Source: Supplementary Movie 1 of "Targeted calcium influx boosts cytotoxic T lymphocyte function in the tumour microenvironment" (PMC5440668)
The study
The authors study how the tumour environment affects cytotoxic T cells in mice, and test whether a light-gated channel, CatCh (a calcium-permeable channelrhodopsin variant), can be used to control calcium in those T cells.

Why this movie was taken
It is a test of the CatCh tool in cultured HEK293 cells (HEK293T in the methods), before its use in T cells. Cells were transiently transfected with mCherry alone (control) or CatCh-mCherry and loaded with Fluo-4/AM, a dye that is brighter when intracellular calcium rises. The grey signal shown is Fluo-4; mCherry is not shown separately. The same 488-nm light excites the dye and stimulates CatCh. Two fields are shown side by side, both marked "488 nm light". The panels are not named; the caption order suggests control left and CatCh right, but this is not certain. The printed clock runs from 00:00:00 to 00:05:00, probably h:min:s, so about 5 min at roughly 1 s per frame. Scale bar 20 µm according to the movie caption.

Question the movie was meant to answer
Does intracellular calcium change during 488-nm illumination in control or CatCh-transfected cells, and if so, when and in which cells?

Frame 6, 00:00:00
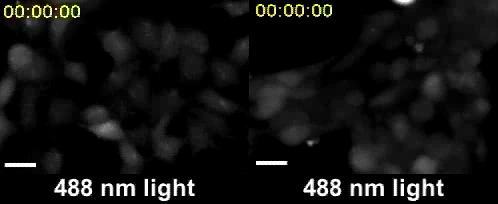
These HEK293 cells are at or near resting calcium. The movie's opening title names one field as control cells and the other, with the crowded sheet, as CatCh+ cells. Most cells in both show only dim, diffuse Fluo-4 signal, as expected when plasma-membrane and ER pumps hold cytosolic calcium near 100 nM against roughly millimolar calcium outside. That steep gradient is what CatCh should exploit: blue light isomerises its retinal, the channel opens, and cations including calcium flow in. HEK cells have little voltage-gated calcium current, so any rise should start with CatCh itself, perhaps amplified by store release; in astrocytes, most of the CatCh-evoked rise came from ER stores (PMC4169180). Cells with mCherry alone lack this route and test whether light or dye loading alone disturbs calcium.

A few cells are already brighter, including an adjacent pair in the control field and scattered rounded cells in the CatCh field. Fluo-4 is a single-wavelength dye, so this may reflect uneven loading or cell thickness as much as higher calcium. The saturated body at the edge of the CatCh field is possibly a dying or overloaded cell.

Because the excitation light is also the stimulus, there is no true dark baseline; each cell must be compared with its own start. Transient transfection is patchy, so responses should differ between neighbours, but without the mCherry image expressing cells cannot be identified.

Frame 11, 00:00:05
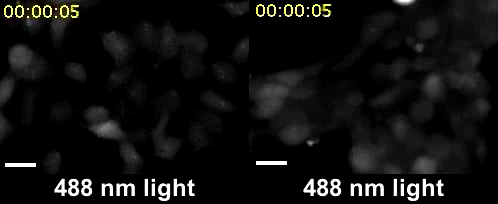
Neither population of HEK293 cells has made a clear calcium response in the first five seconds of blue light: the cells that started bright in Fluo-4 are the same ones now. In the control field nearly all cells dim together, by about the same absolute amount whether they are dim or bright. Bleaching or calcium extrusion would take most from the brightest cells, so a shift in image background or encoding fits better.

In the CatCh field the dimming is much smaller, and one cell goes the other way: an oval cell in the cluster at the sheet's open edge gains about 14%. That is too small to call a calcium rise yet, since the first frame is also encoded less sharply.

The nearly flat signal in the CatCh field does not mean the channel is closed. In other work, channelrhodopsins open within milliseconds, but Fluo-4 reports bulk calcium, not the current itself. Early influx is probably small enough for calcium-binding proteins, the dye and the membrane and ER pumps to absorb. Low expression or weak stimulation by the imaging light could also explain the silence.

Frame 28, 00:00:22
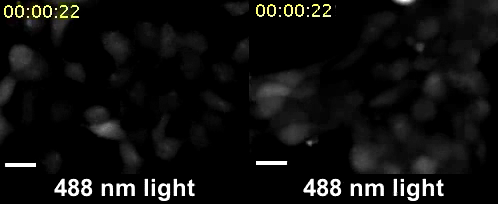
Most HEK293 cells still hold calcium near rest after 22 s of blue light, but one cell in the CatCh field is rising slowly. In the cluster at the open edge of that cell sheet, the oval cell's Fluo-4 signal climbs gradually to about a third above its start, while the cells touching it stay level or dim. That is what patchy transfection would predict if this cell carries more channel, with influx beginning to outrun its pumps and buffers. The change is small, and a spontaneous store release or a slight focus shift could look similar.

Elsewhere both populations fade slowly, including the rounded cells deeper in the CatCh sheet. The loss is again similar in dim and bright cells, which fits a shared image background shift better than dye bleaching or calcium extrusion. Such a shift could hide a weak rise, so a flat or slightly falling signal does not exclude some CatCh influx. The control cells show no rise, so light alone has not visibly disturbed their calcium.

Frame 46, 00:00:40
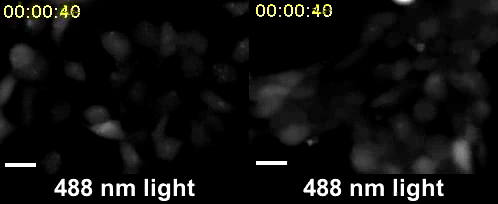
Two adjoining HEK293 cells in the CatCh field now fire clear calcium transients, one overlapping the other. The first, near the outer side of the crowded sheet, is only just rising in Fluo-4 at 25 s, bright by 28 s and peaks at 30 s at about five times its baseline, then decays over more than 10 s. While it is still at roughly half its peak, the adjoining cell below it begins to brighten, from about 36 s, and is strongly lit by 40 s.

A fast rise and slower decay under constant light is not what steady CatCh influx alone would give. Probably influx reaches a threshold, IP3 receptors release ER calcium, and pumps then clear it. The second cell may have been triggered by its neighbour, through gap junctions or released ATP, or have reached its own threshold independently; one pair cannot distinguish these. Spontaneous store release also remains possible, although no control cell fires; in other work, a few of hundreds of unstimulated HEK293T cells showed sporadic calcium rises (PMC5352684).

The oval cell that rose by 22 s has largely faded back into its cluster, so its rise was brief and not sustained loading.

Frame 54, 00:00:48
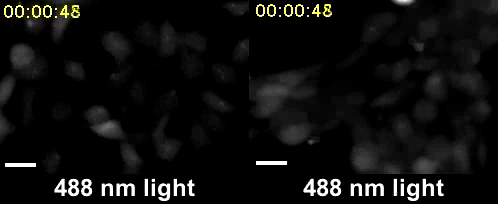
The second HEK293 cell in the CatCh field completes its calcium transient and returns close to rest while the blue light stays on. Its Fluo-4 signal peaks around 41-42 s, falls steeply from 43 s and has lost most of its excess by 48 s. Bleaching cannot explain a loss this fast in one cell, so calcium is being removed: probably ER and plasma-membrane pumps clear it as high calcium shuts the IP3 receptors. Any steady CatCh influx in this cell is therefore too small to hold calcium up, which still favours a release pulse.

The rise and fall take similar times here, so the fast-rise, slow-decay shape described earlier does not fit this cell well; its pulse is about 6 s wide at half height, against 11 s for its neighbour. The first cell's residual glow also fades, and no third cell fires. If the first cell did trigger the second, the signal has not visibly travelled further. The control cells remain quiet.

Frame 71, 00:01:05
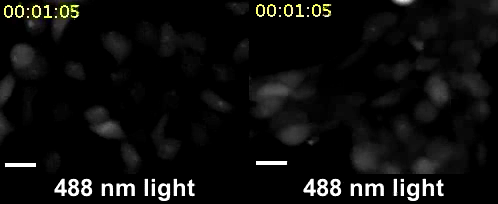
Another HEK293 cell in the CatCh field raises its calcium after about a minute of light. This oval cell, deeper in the crowded sheet, holds an almost flat Fluo-4 signal until 62 s, then brightens across its whole body by 65 s, while the rounded cell beside it hardly changes. A long quiet period and then a rise within about 3 s again suggests a threshold, probably store release added to slow CatCh influx, though a spontaneous release could look the same. Its fate will show whether this is another pulse or lasting entry.

The last glow from the earlier activity, lower in the sheet, fades by about 54 s. The new responder lies some distance away and starts later, which favours independent timing over a wave.

Two weaker rises occupy the interval: an elongated cell at the outer side brightens modestly from about 54 s, and the oval cell at the open edge stands out slightly again in its cluster. Either could be subthreshold influx or a small release. The control cells only dim slowly, still without a transient.

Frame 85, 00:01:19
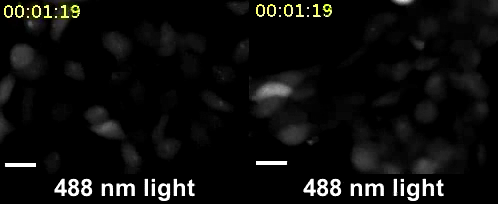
The oval HEK293 cell at the open edge of the CatCh field, which rose weakly at 22 s, now clearly raises its calcium. Its Fluo-4 signal is nearly flat until about 72 s, creeps up from 74 s, then climbs faster to its brightest yet at 79 s. A slow ramp that accelerates fits CatCh influx gradually outrunning pumps and buffers, with calcium then probably promoting its own release through IP3 receptors. A slowly starting spontaneous release could look similar. The weak earlier rises may have been failed attempts in the same cell. The cells touching it stay dim, so the signal has not visibly spread through gap junctions or ATP, and a focus shift is unlikely.

The deeper oval cell that fired at 65 s stays bright to 67 s, dims sharply by 70 s and is close to its neighbours by 72 s. That answers the earlier question: it made another pulse, with calcium cleared despite continued light. The control cells remain quiet.

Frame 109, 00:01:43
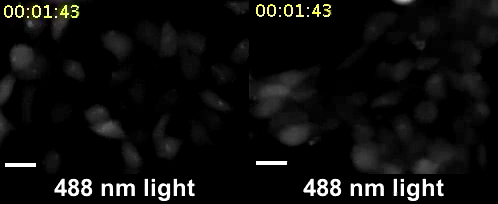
The oval HEK293 cell at the open edge of the CatCh field clears most of its calcium load while the blue light stays on, so this too is a transient. Its Fluo-4 signal stays near its peak to about 84 s, eases by 87 s, falls most clearly between 88 and 95 s, and is back near its level before the pulse by 99-103 s. At half height the pulse lasts about 11 s, much like the first cell's pulse near 30 s and about twice as long as the second and third. Slower clearance, or CatCh influx prolonging the release, could explain the wider pulses, but lasting influx did not outrun the pumps as the accelerating ramp had suggested. CatCh desensitising in constant light could also contribute.

The touching cells never fire, which further weakens the case for spread from this cell. No new transient appears elsewhere in the sheet.

The control field has no pulse, but one comma-shaped cell near the bright pair brightens gradually by about half between 1:25 and 1:45, more than its neighbours. So slow drift, unlike pulses, also occurs without CatCh; it may be a change in cell shape or resting calcium. Faint cells in both fields look slightly brighter by the end, probably a shared display effect.

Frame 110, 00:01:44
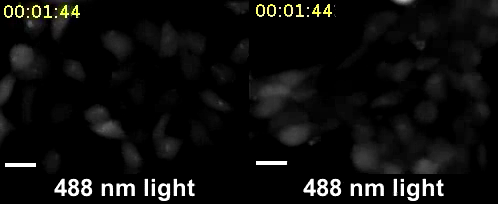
Neither population of HEK293 cells visibly changes its calcium in this one-second step. The CatCh cells, including those deep in the crowded sheet, keep the same Fluo-4 pattern, with differences no larger than frame-to-frame flicker, and the control cells are equally steady. The oval cell at the open edge of the sheet stays near the low level it reached after its transient, neither refilling with calcium nor visibly falling further.

One second would be long enough to catch part of a rise like the earlier ones, which took about 3 s, so no cell appears to be in the fast phase of a transient now. With the light still on, this quiet suggests that any CatCh influx is being matched by pumps and buffers, or is too weak for Fluo-4 to report. It cannot separate those possibilities from low expression or channel desensitisation.

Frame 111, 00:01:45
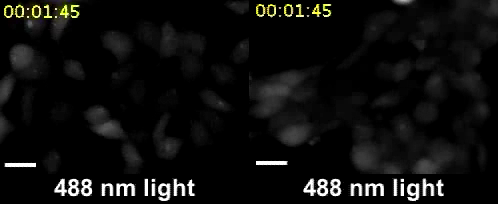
The HEK293 cells in both fields stay near the calcium levels they held a second ago, and no cell starts a transient. In the CatCh field, the oval and rounded cells deep in the crowded sheet keep the same Fluo-4 pattern. The oval cell at the open edge stays low, and the control cells are just as quiet.

Many faint cells in both fields look very slightly brighter, while the brightest hardly change. A shared step within one second, in control and CatCh cells alike, is too synchronous for calcium entry into separate cells, so it is probably a video-encoding refresh.

None of the cells that fired earlier is firing again here, despite continued light. They may still be refilling their ER stores or recovering IP3 receptor sensitivity, or their CatCh current may be too small to trigger another release; one quiet second cannot tell these apart.

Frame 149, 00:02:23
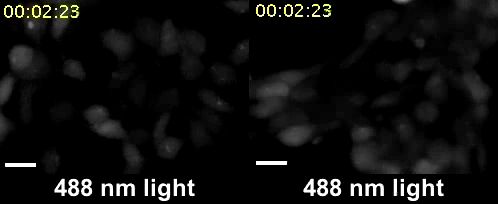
The HEK293 cells of the CatCh sheet end the quiet spell with pulses at several separate sites. A cell at its far upper outer side rises in Fluo-4 from about 1:56, peaks near 2:00 and fades by about 2:20. The narrow outer cell that fired first, near 0:30, fires again: it is only just visible at 1:58, strong by 2:04, clearly lower at 2:10 and almost gone by 2:23. Its second pulse, about 93 s after the first, shows that its stores and release machinery had recovered under constant light. This time the adjoining cell below makes no pulse, so coupling between them is not obligatory.

As it recovers, two others gain calcium. An elongated cell further along the outer side brightens gradually, most clearly from 2:17 to 2:23, and a rounded cell at the sheet's inner border rises from about 2:15. The rounded cell between the fired cell and the elongated one changes little, and the inner-border cell is far away, so simple cell-to-cell spread is unlikely, though released ATP could still contribute. The control cells make no pulse, which strengthens the link to CatCh, but spontaneous activity in a denser culture is not excluded.

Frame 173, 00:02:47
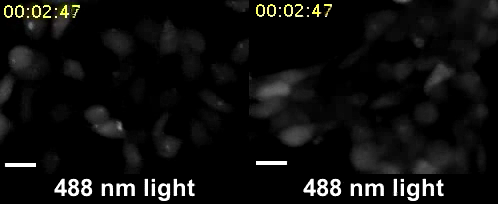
The HEK293 cells of the CatCh field keep making separate calcium pulses. The elongated outer cell peaks in Fluo-4 near 2:27 and is mostly cleared by 2:35; the inner-border cell fades over the same period, so pumps again outpace any CatCh influx. A wedge-shaped cell deeper in the sheet stays nearly flat until 2:44, then lights up along its length by 2:47 while the cells around it stay dim. That abrupt rise fits store release, probably primed by CatCh influx, and coming after the others recovered, it does not look like a spreading wave. The oval open-edge cell that fired near 1:20 rises again, slowly, to more than half above its level at 2:14, a weaker and more gradual response than its first.

The control field is no longer entirely quiet. The lower cell of the bright pair develops an intense spot, roughly 4 by 6 µm, at one end from about 2:35, brightest near 2:45 and still present at 2:47, without a matching whole-cell rise. It could be local calcium entry, a bleb or membrane damage, or dye in an organelle, so light or dye stress remains possible.

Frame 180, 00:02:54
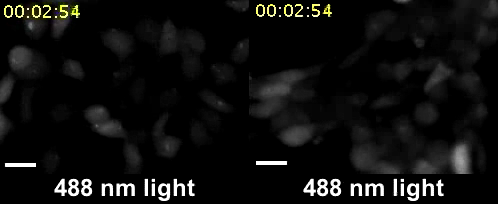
The HEK293 cell at the lower outer side of the CatCh sheet, by position and outline the second cell of the pair that fired near 0:41, now fires again in one of the strongest calcium pulses so far. Its Fluo-4 signal is barely above its surroundings at 2:50, clear at 2:52, and intense along its visible length by 2:53-2:54. Such a steep rise, after nearly three minutes of constant light, fits regenerative ER release, probably primed by CatCh influx, better than influx alone; the two minutes since its first pulse were enough for the store to recover.

The wedge-shaped cell peaks around 2:49-2:50 and has lost about half its excess by 2:54, and the slow rise in the open-edge oval cell also subsides, so both are transients. The lower outer cell starts as the wedge-shaped cell passes its peak, but lies roughly 60 µm away with quiet cells between. Independent timing is therefore likelier than gap-junction spread, though diffusing ATP remains possible.

In the control field, the local bright spot fades to near its earlier level by 2:51-2:54 without a whole-cell rise. Its reversal makes lasting membrane damage less likely, but a local calcium event and a moving dye-filled organelle remain indistinguishable.

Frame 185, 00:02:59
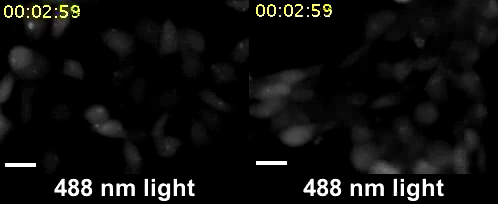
The strongly firing HEK293 cell at the lower outer side of the CatCh sheet has cleared most of its calcium within about 5 s, under unchanged light. Its Fluo-4 signal holds until 2:55, falls most steeply from 2:56 to 2:57 and is only modestly above its surroundings by 2:59. As with earlier pulses, pumps probably take over once store release stops, so any remaining CatCh influx is too weak to keep calcium high.

The cell touching its upper end starts to brighten around 2:57 and stands out by 2:59. These are the same two cells that fired in sequence near 0:30-0:41, now in the reverse order. The repeat lends some support to local signalling through gap junctions or ATP, and the reversal means neither cell always leads. A cell further along the sheet's lower edge also rises from about 2:54, but the cells between stay steady, so coincidence remains possible.

The wedge-shaped cell nears baseline around 2:57. The control cells show no transient.

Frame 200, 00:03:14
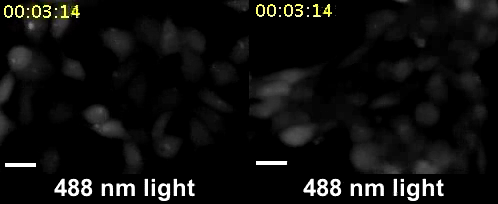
Both HEK293 cells that were starting to rise in the CatCh field complete full calcium pulses and recover under constant light. The upper cell of the outer pair is bright in Fluo-4 at 3:01-3:05, still raised at 3:07 and level with its surroundings by 3:14. It peaks about 8 s after its partner, when the partner has nearly recovered, a lag that fits a messenger passing between touching cells, such as IP3 or calcium through gap junctions, or ATP. Independent firing remains possible.

The lower-edge cell fires strongly: it is brightest at 3:01 and has fallen by more than half by 3:07. It peaks at almost the same time about 60 µm away, while the cells between stay steady, so a contact-spread wave is unlikely. Pumps again outpace any CatCh influx.

A cell at the far upper outer side, by position the one that fired near 2:00, brightens from about 3:10 and is at its peak at 3:14, some 85 µm from these two. The control cells make no pulse; the comma-shaped cell that drifted up from 1:25 has settled most of the way back since about 2:55. The denser CatCh culture remains a possible confounder.

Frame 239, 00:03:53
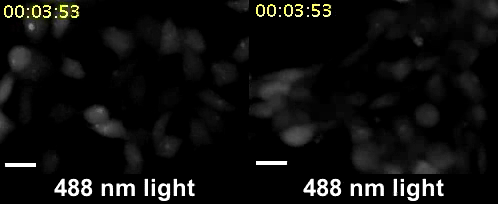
Two more HEK293 cells in the CatCh field make brief calcium pulses, one deep in the sheet and one at its open edge. The deep oval cell is dim in Fluo-4 at 3:14, bright through most of its body at 3:20-3:21 and close to its starting level by 3:26. By position and its rounded neighbour, it is the cell that fired near 1:05, so it probably refilled its ER stores and regained IP3 receptor sensitivity over about two minutes, perhaps helped by CatCh influx, though spontaneous oscillation would look similar. The rounded cell beside it again does not fire. The far upper outer cell completes its pulse and is near rest by 3:24.

A previously dim cell in the open-edge cluster then rises about fourfold from 3:34, peaks at 3:37 and clears by 3:45. As it fades, its oval neighbour, which fired near 1:20, gains about a third until 3:50. This could be a weak local trigger or coincidence. No strong pulse follows before 3:53.

Slower changes run in both fields: the brightest cell of the open-edge cluster has climbed by about 40% since 1:20, and the upper cell of the control pair by more than half. Gradual brightening is therefore not specific to CatCh and may reflect cell rounding, dye redistribution or a slow change in resting calcium.

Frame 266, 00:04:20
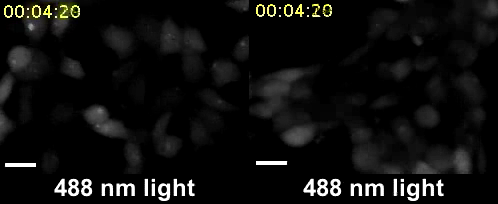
The lull ends as the same two adjoining HEK293 cells at the lower outer side of the CatCh sheet fire calcium pulses in sequence. The upper cell is barely visible in Fluo-4 at 4:02, clear by 4:07 and brightest at 4:10. It loses more than half of that signal by 4:15 and is near its surroundings by 4:20. The larger cell below it is still dim at 4:15 but strongly lit at 4:20. Stores and CatCh can therefore still support strong responses after more than four minutes of light, so the lull was not lasting depletion or complete desensitisation.

This is the third sequence in this one pair, with lags of about 11, 8 and 11 s, and the order is again upper then lower, as at 0:30 and opposite to 2:54. Each pulse of the lower cell has come within about 11 s of one in the upper, which adds some support for local signalling by IP3, calcium or ATP, but the upper cell also fired alone at 2:04, and independent oscillators with few pulses could coincide. Other neighbours do not join.

In the control field many cells become slightly brighter together after 4:10, by a similar amount in dim and bright cells, which points to an image offset; none makes a transient.

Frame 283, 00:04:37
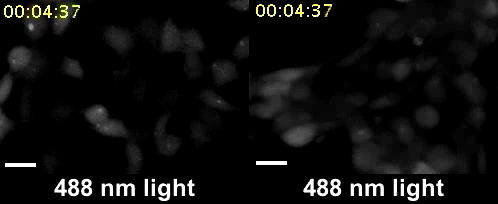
The larger of the two adjoining HEK293 cells at the lower outer side of the CatCh sheet finishes its calcium pulse and clears it under unchanged light. Its Fluo-4 signal is strongest around 4:21-4:22, has lost more than half its excess by 4:26 and merges with its dim surroundings by 4:29. The cell was still dim at 4:15, so the whole pulse lasts under 15 s, and the loss is too fast and too local for bleaching. Probably IP3 receptors close and the ER and plasma-membrane pumps take over, with any remaining CatCh influx too small to hold calcium up.

The upper partner does not fire again, and the large rounded cell beside the responder stays steady. If a messenger did pass between the pair, it went no further, perhaps because the first cell was refractory and other neighbours were poorly coupled or less primed.

No strong pulse follows by 4:37, though the elongated outer cell and the inner-border cell, both of which fired near 2:27, rise weakly around 4:21-4:30 and 4:32-4:37. The control cells show no whole-cell transient; they brighten and then dim slightly in step, which again looks like an image offset.

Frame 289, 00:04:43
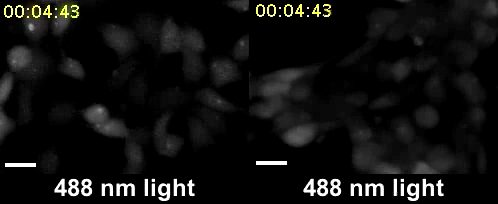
The HEK293 cells of both fields pass most of these six seconds without a strong calcium pulse, but two CatCh cells begin to rise at the end. The cell at the sheet's lower edge that fired at 3:01 is about 40% brighter in Fluo-4 at 4:43 than at 4:37, and the far upper outer cell also starts to brighten, from a lower level. The adjoining pair that last fired stays near rest, as do the open-edge cluster and the cells deep in the sheet. Illumination therefore does not hold these cells in a raised-calcium state; quiet intervals separate the pulses, and refractory IP3 receptors, partly refilled stores or simple chance could each set their length.

In the control field, many faint cells become more visible together between 4:42 and 4:43. Dim and bright cells all gain nearly the same small amount within one second, while the CatCh field does not change, so this is an offset in the recording or display, not calcium entry or a general rise in light. The control cells therefore still show no whole-cell transient.

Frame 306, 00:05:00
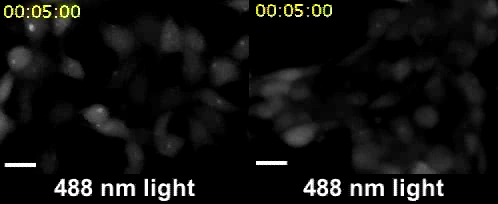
The cells of the CatCh field are still making separate calcium pulses as the movie ends, and the late responders are cells that fired before. The lower-edge cell is strong in Fluo-4 at 4:46-4:49, falling by 4:51 and nearly cleared by 4:57, about 107 s after its first pulse. The far upper outer cell fires its third pulse, peaking at 4:49-4:51 and clearing by 4:57. They overlap in time but lie over 100 µm apart, so coincidence or a diffusible signal is likelier than contact spread.

The elongated outer cell then rises modestly at 4:54-4:57 and fades by 5:00, just as the upper cell of the outer pair, about 30 µm below it, begins to brighten for a fifth time. That last rise is cut off, so its fate is unknown. A small bright body among the cells loses its signal within about 2 s near 4:44; a dead fragment bursting or drifting away is likelier than calcium clearance.

The control cells still show no whole-cell transient, though some have brightened slowly. Over five minutes the contrast favours CatCh influx priming asynchronous, repeated store release rather than holding calcium high, but expression in each cell and culture density remain unverified.

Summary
HEK293 cells keep cytosolic calcium low with ER and plasma-membrane pumps; in CatCh cells, blue light should open a calcium-permeable channel. In this movie, whose opening title names the control and CatCh+ fields, neither population responded clearly in the first seconds; one open-edge CatCh cell drifted up by about a third by 0:22. From about 0:25, ten or so cells in the CatCh field made about 19 clear, separate Fluo-4 pulses, each two- to sevenfold. An adjoining outer pair fired repeatedly: the upper cell at 0:30, 2:04, 3:02 and 4:10, the lower at 0:41, 2:54 and 4:21. A deep oval cell fired at 1:06 and 3:20, a lower-edge cell at 3:01 and 4:47, and a far upper outer cell at 2:00, 3:14 and 4:50. Others fired once clearly, at 1:20, 2:26-2:28 (two cells), 2:49 and 3:37. Pulses lasted about 4-12 s at half height under unchanged light. The upper pair cell was rising again when the movie stopped.

CatCh influx is therefore probably too small to hold calcium high, but may prime IP3-receptor store release, which pumps then reverse. That mechanism is inferred here; in astrocytes, CatCh-evoked rises came mostly from ER stores, with ATP contributing (PMC4169180). Control cells showed no whole-cell pulse, only a local bright spot at 2:35-2:54. Some cells in both fields brightened slowly, so gradual drift is not specific to CatCh.

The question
The movie answers largely. Calcium pulses occur during 488-nm illumination, but only in the CatCh field, as asynchronous, reversible events in a subset of cells. They begin around 0:25-0:28 and continue to the end. Clear examples are 0:30, 0:41, 1:06, 1:20, 2:04, 2:54, 3:01, 3:20, 3:37, 4:21 and 4:47. The control stays without whole-cell pulses throughout; shared brightness steps there, as at 4:43, add the same amount to dim and bright cells and are image offsets.

This supports a CatCh effect but does not prove it. Expression in each cell is not shown, the CatCh culture looks denser, and there is no dark baseline or light-off period. Sporadic calcium rises were seen in a few of hundreds of unstimulated HEK293T cells (PMC5352684), fewer than here, but spontaneous activity cannot be excluded.

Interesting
1. One adjoining pair fired in close sequence three times, with lags of about 11, 8 and 11 s and reversed order the second time. This could mean IP3 or calcium passing through gap junctions, or ATP release. Low to moderate confidence: the upper cell also fired alone at 2:04, other neighbours stayed silent, and shifting the pulse times at random gives such coincidence in roughly 1 of 20 cases. Test with carbenoxolone, apyrase and more pairs.

2. At least four other or paired cells fired repeatedly, at intervals of about 60-135 s. The gap could reflect store refilling or IP3-receptor recovery, and repeated firing argues against depletion or full channel desensitisation. Fairly high confidence that these are the same cells, since outlines and positions match; low confidence in the cause. Test by emptying stores with thapsigargin, removing external calcium and varying light dose.

3. Slow brightening affects single cells in both fields: the upper cell of the control pair roughly doubles and the brightest open-edge CatCh cell gains about half, while bright spots appear in several control cells. Cell rounding, dye moving into organelles or light stress could explain it; a slow rise in resting calcium is possible. Low confidence. Test with a calcium-insensitive dye, organelle markers and reduced illumination.

